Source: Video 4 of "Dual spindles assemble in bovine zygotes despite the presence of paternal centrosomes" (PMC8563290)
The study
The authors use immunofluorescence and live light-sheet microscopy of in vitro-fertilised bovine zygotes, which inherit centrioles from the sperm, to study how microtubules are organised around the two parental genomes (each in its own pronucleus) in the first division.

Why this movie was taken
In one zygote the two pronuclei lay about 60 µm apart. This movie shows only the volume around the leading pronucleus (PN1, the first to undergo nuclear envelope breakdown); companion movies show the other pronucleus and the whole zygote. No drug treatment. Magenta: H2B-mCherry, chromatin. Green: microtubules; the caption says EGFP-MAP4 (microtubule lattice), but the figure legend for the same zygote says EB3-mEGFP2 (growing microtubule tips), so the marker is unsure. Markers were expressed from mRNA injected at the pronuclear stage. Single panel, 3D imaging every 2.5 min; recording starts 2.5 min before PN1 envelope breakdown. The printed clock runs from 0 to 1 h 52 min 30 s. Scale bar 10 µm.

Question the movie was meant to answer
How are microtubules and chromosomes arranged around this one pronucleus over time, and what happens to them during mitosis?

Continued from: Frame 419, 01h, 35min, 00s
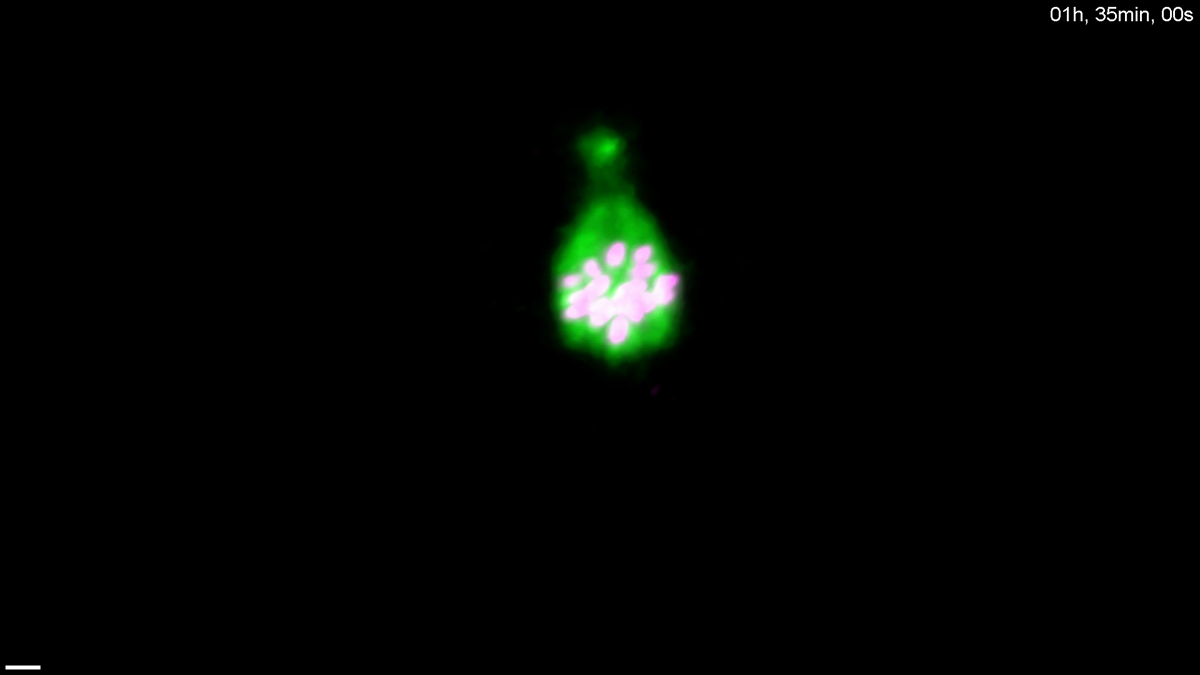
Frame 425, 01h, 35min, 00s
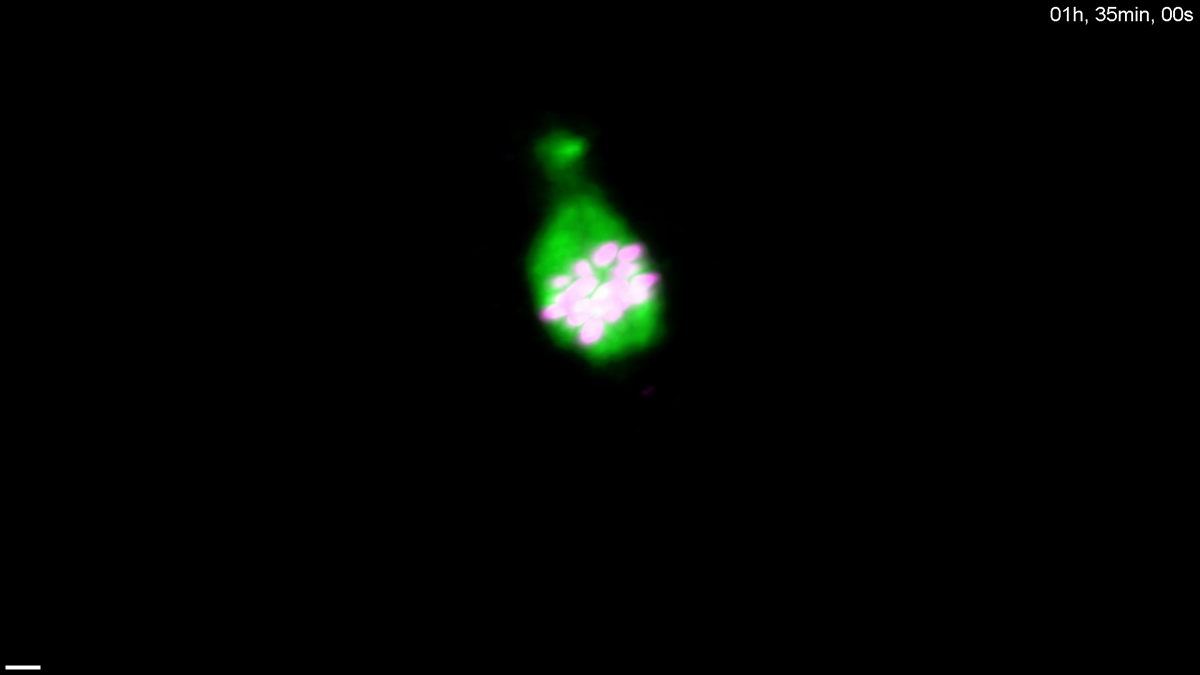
PN1 is still at the same metaphase moment, because the clock holds at 1 h 35 min and only the viewpoint turns. The chromosomes look more crowded because the tilted plate overlaps itself more from this side, so this is neither tightening nor segregation.

The centrosome's bright focus now looks like a short bar near one side of the aster. That could suggest a closely spaced pair, but a tiny H2B-positive speck beyond the opposite spindle end stretches in a similar direction, so poorer resolution in depth is the likelier cause. A single centrosome remains favoured, though not proven. The speck is far smaller and dimmer than a chromosome, so it is not good evidence for one lost from the plate.

The neck bends away from the spindle body's axis from this side too, supporting a flexible tether to the aster. The opposite end still shows no bright focus.

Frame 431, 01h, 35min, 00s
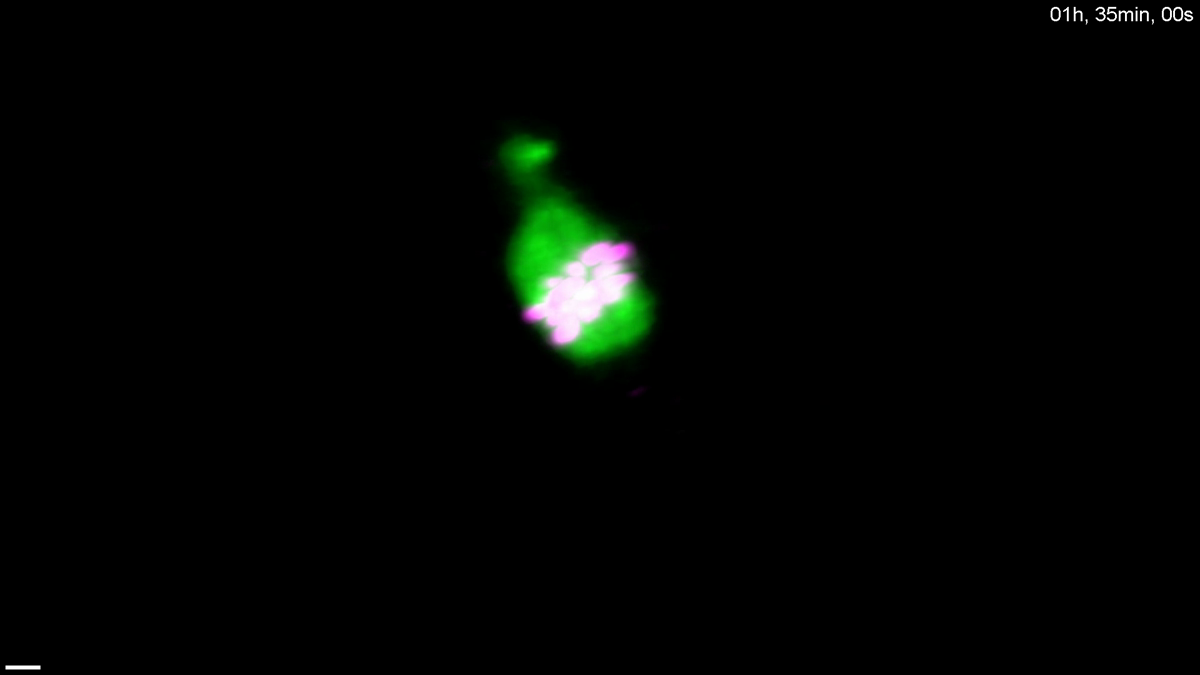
PN1 remains at the same metaphase moment: the clock still holds at 1 h 35 min and the view is turning the plate back toward edge-on. The chromosomes therefore seem to close into a narrower band without any real congression. This helps confirm alignment, because chromosomes that looked scattered along the spindle axis fall back into one plate, with no second set separating from it.

The turn uncovers more of the half-spindle opposite the aster, which is densely filled with microtubules right up to a broad, blunt end without a bright focus. Microtubule density there looks similar to the aster-side body, so a centrosome does not seem necessary to sustain it; chromosome-driven nucleation and branching remain the probable source. The outermost chromosomes reach the spindle's edge, where they overlap little microtubule signal, though their attachments are not resolved. The aster stays about 40 µm from the plate on its neck.

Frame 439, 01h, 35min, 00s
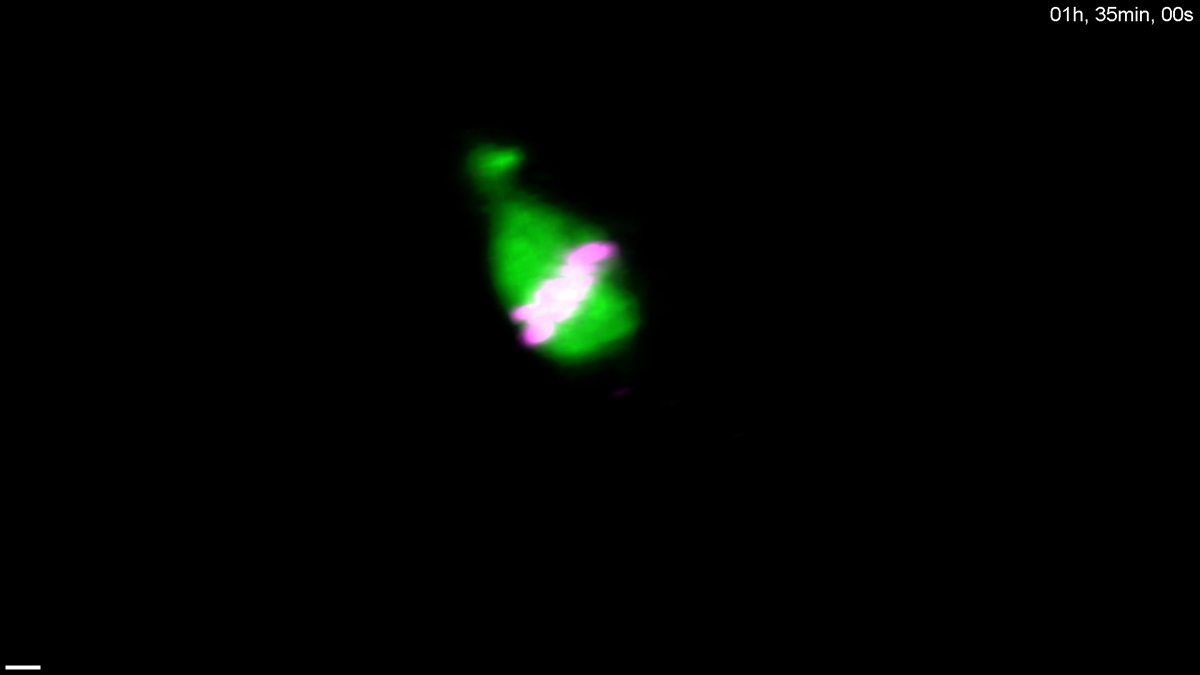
PN1 is still at the same metaphase moment, with the clock held at 1 h 35 min, and the plate has turned almost fully edge-on. Its chromosomes now overlap in one continuous band about 37 µm long and roughly 14 µm thick, with no gap along its middle. This is nearly the reverse of the viewpoint from which the rotation began, so it shows from the other side that they are aligned and that sister sets have not visibly separated.

Seen edge-on, the plate also gives a better test of what orients it. The aster lies about 40 µm away, roughly 20–25° off the line perpendicular to the plate, while dense microtubules flank both faces. Chromosome position is therefore probably set mainly by the spindle body rather than by the displaced centrosome, although forces cannot be measured here. The body reaches farther on the aster side, tapering into the neck, whereas the opposite half is shorter and blunt, still without a bright focus.

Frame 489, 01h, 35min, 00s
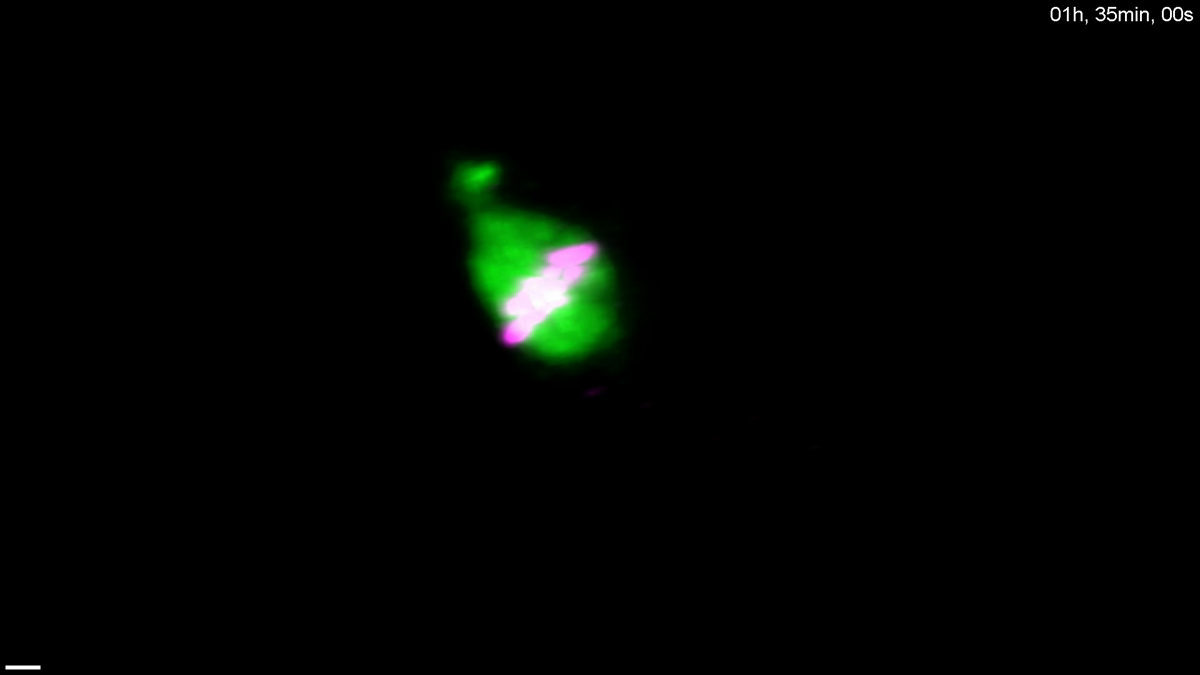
PN1 is at the same metaphase moment: the clock still holds at 1 h 35 min, and the view is turning just past edge-on. The chromosome band looks slightly rougher and thicker only because the plate is opening again. No second chromosome set separates from it, so anaphase still has not visibly begun.

The new angle changes the reading of the aster-side pole. The spindle body ends there in a broad shoulder, and the neck leaves from one corner rather than from a central tip. The earlier picture of a dome focused into the neck was therefore too simple and held only for some views. Both ends may be loosely focused, as in other chromosome-driven spindles, with the centrosome, about 39 µm from the plate, tethered to only some of the bundles on its side. That would probably limit how much the aster's pull affects chromosome alignment. The opposite end remains rounded and has no bright focus.

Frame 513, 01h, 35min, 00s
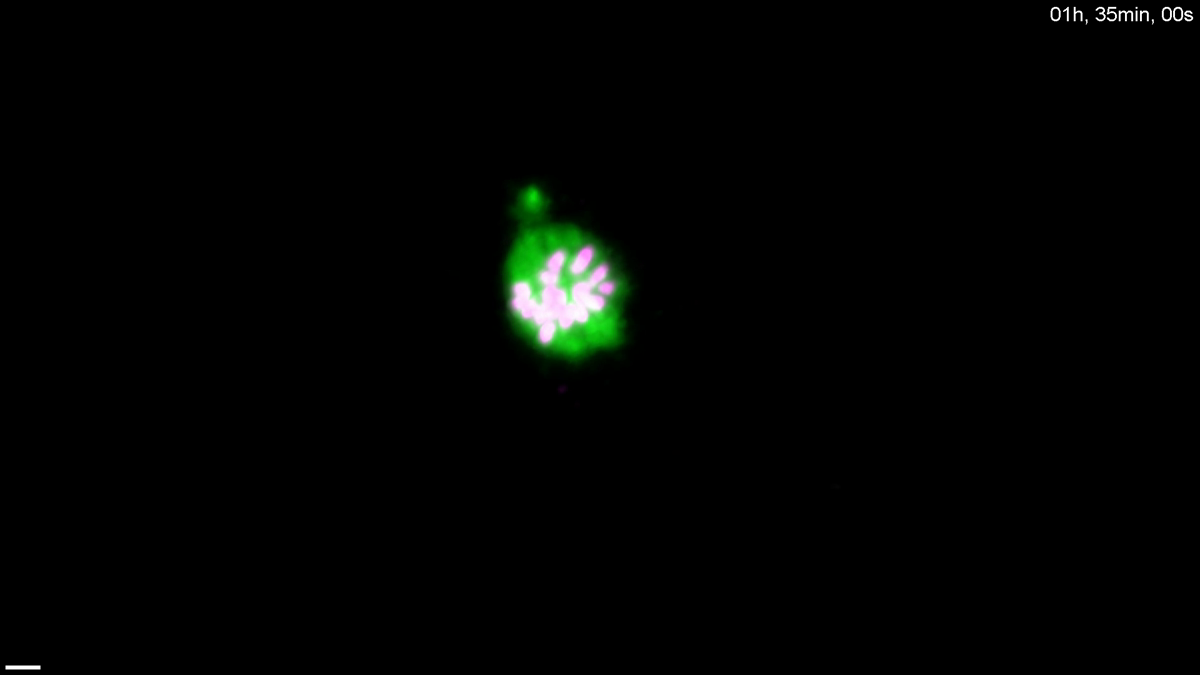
PN1 is still at the same metaphase moment: the clock holds at 1 h 35 min and the view swings from edge-on toward face-on. The band opens into a tilted disc of separate chromosomes, so this is neither scattering nor anaphase. The chromosome pattern is roughly the mirror image of the earlier oblique views, so this is the spindle seen from behind. The aster seems closer, about 29 µm from the plate centre instead of 40, because its tether is now foreshortened and the whole spindle looks somewhat smaller from this side.

Several rim chromosomes fan outward like a rosette. Cattle autosomes carry their centromeres near one end (PMC8695558), so the arms probably trail outward while kinetochores face inward, though kinetochores are unmarked. Chromatin also crosses the middle, so my earlier ring or horseshoe is uncertain; overlap in this oblique view may fill a gap.

The aster's bar shrinks to a compact spot, and the H2B-positive speck shortens with it. This supports depth blur rather than a centrosome pair, so one centrosome remains favoured. No second bright focus appears.

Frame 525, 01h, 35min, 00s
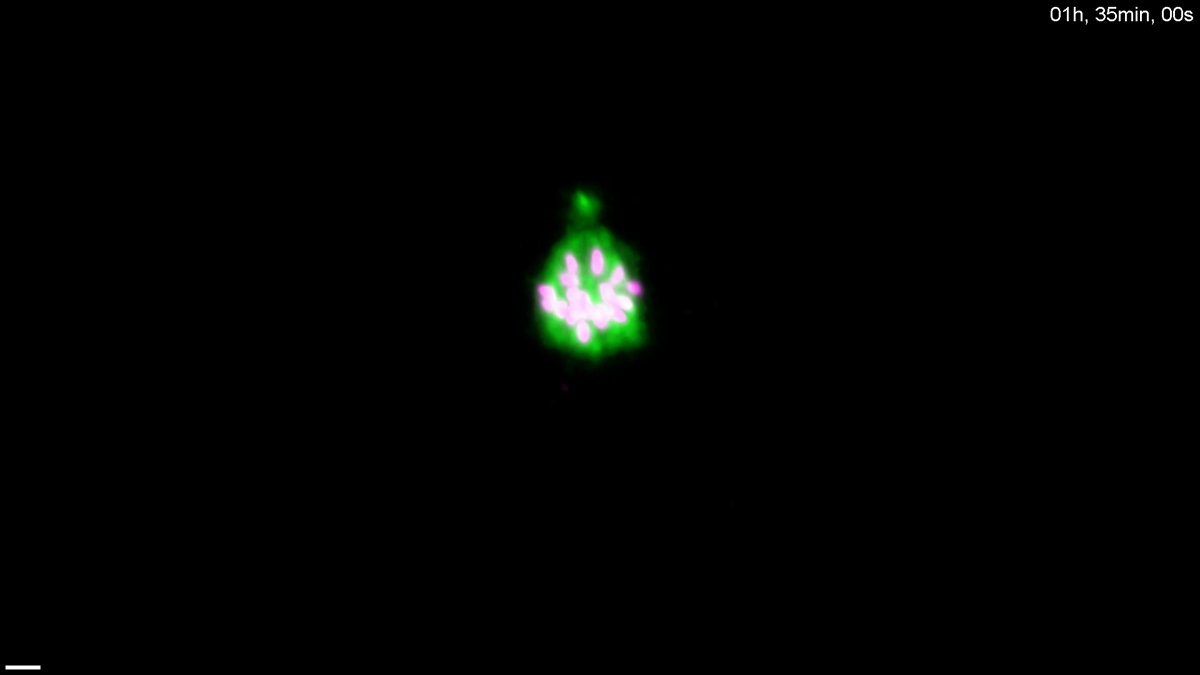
PN1 is at the same metaphase moment: the clock holds at 1 h 35 min and only the viewpoint turns, so the narrower plate and regrouped chromosomes are parallax, not congression or segregation.

This side shows the spindle body tapering toward the aster, with a few microtubule bundles converging on the neck, while the opposite end stays about as wide as the plate and has no bright focus. The aster now lies almost centrally beyond the taper, so the off-corner neck seen earlier was again specific to a viewpoint, and its offset probably lies mostly in depth here. Some gathering of bundles on the aster side therefore seems real, perhaps by dynein and NuMA, though it is incomplete.

Microtubule signal shows between the separated chromosomes on the aster-facing rim, while chromatin still crosses the middle, so a ring remains unproven. One rim chromosome sits at the spindle's edge, with little overlapping microtubule signal; its attachment cannot be judged.

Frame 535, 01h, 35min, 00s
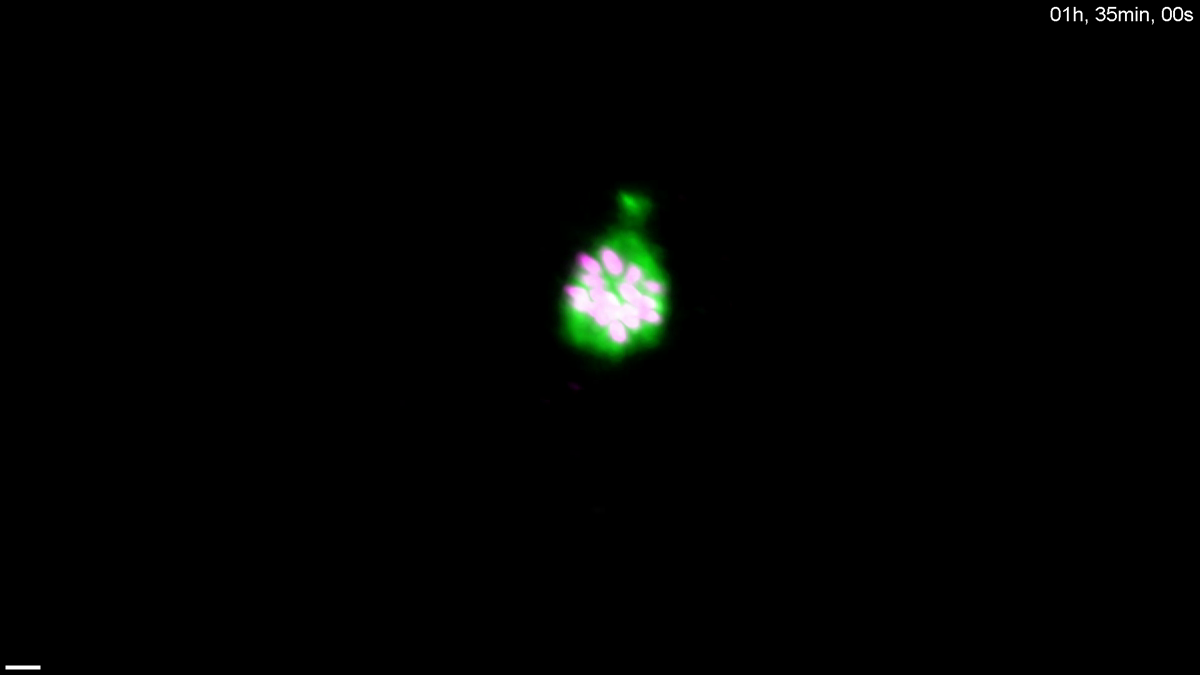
PN1 is still at the same metaphase moment: the clock holds at 1 h 35 min and only the viewpoint turns, so the chromosomes' apparent regrouping is not segregation, and no second set separates from the tilted plate.

The turn resolves one doubt about a chromosome at the spindle's edge. It now overlaps microtubule signal, while another, on the opposite upper rim, stands out at the edge instead. Sparse overlap therefore partly reflects viewpoint, and neither chromosome looks clearly detached, though attachment remains unresolved. The aster swings off-centre again, supporting an offset hidden in depth in the last view and a neck that joins the body obliquely.

Many chromosome rods now slant the same way as the aster's bar, and the H2B-positive speck stretches too. Depth blur probably lengthens them all, which weakens my earlier rosette reading of outward-trailing arms and still favours a single centrosome. The opposite end stays broad, without a bright focus.

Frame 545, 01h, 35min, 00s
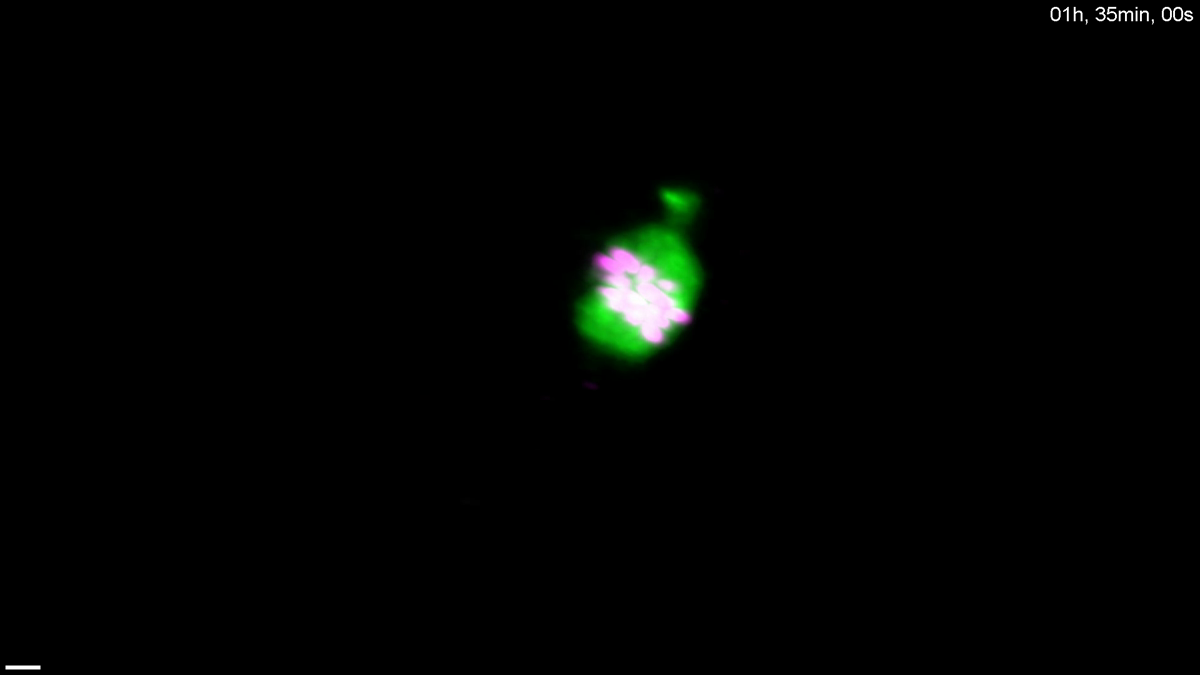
PN1 is still at the same metaphase moment: the clock holds at 1 h 35 min and the view is turning back toward edge-on. The chromosomes that seemed spread along the spindle close into a slanting band, with no second set separating, so this is parallax rather than congression or anaphase.

The turn exposes dense microtubules on both faces of the plate. The aster-side half no longer tapers to a central tip but ends in a broad shoulder, with the neck leaving from one side and the aster about 25° off the plate's perpendicular. The earlier taper was therefore partly a matter of viewpoint, and the centrosome is probably tethered to only part of this end. That again suggests the spindle body, rather than the aster, sets the plate's orientation.

Rim chromosomes at both ends of the plate reach the spindle's edge, where little microtubule signal overlaps them; their attachments remain unresolved. The opposite end still has no bright focus.

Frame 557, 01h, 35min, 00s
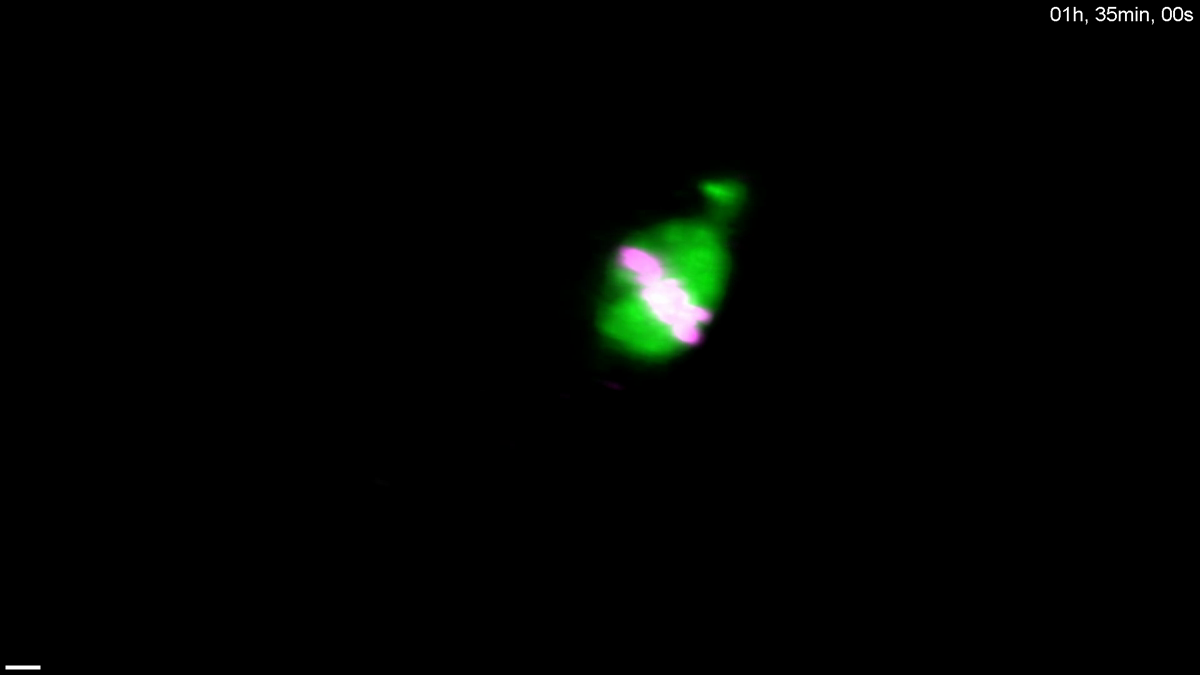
PN1 is still at the same metaphase moment: the clock holds at 1 h 35 min and the view turns the plate edge-on again, close to the viewpoint from which the rotation began. The chromosomes fall into one continuous band about 35 µm long, narrowing from roughly 20 to 15 µm as the plate turns, with no second set on either side. This repeats the view from before the rotation, so it is not an independent test, but it confirms that the chromosomes scattered in between belong to the same single plate.

It also shows that microtubules do not cover the plate evenly. Chromosomes at one rim project into a region with little microtubule signal on either face, whereas the rest of the plate is densely flanked. Those chromosomes may have fewer attachments or lie at the edge of their bundles, but kinetochore fibres are not resolved. At the other rim, a small chromosome bump points toward the aster side while staying in contact with the plate.

The aster again lies 20–25° off the plate's perpendicular, tethered to a broad shoulder, and the opposite end still has no bright focus.

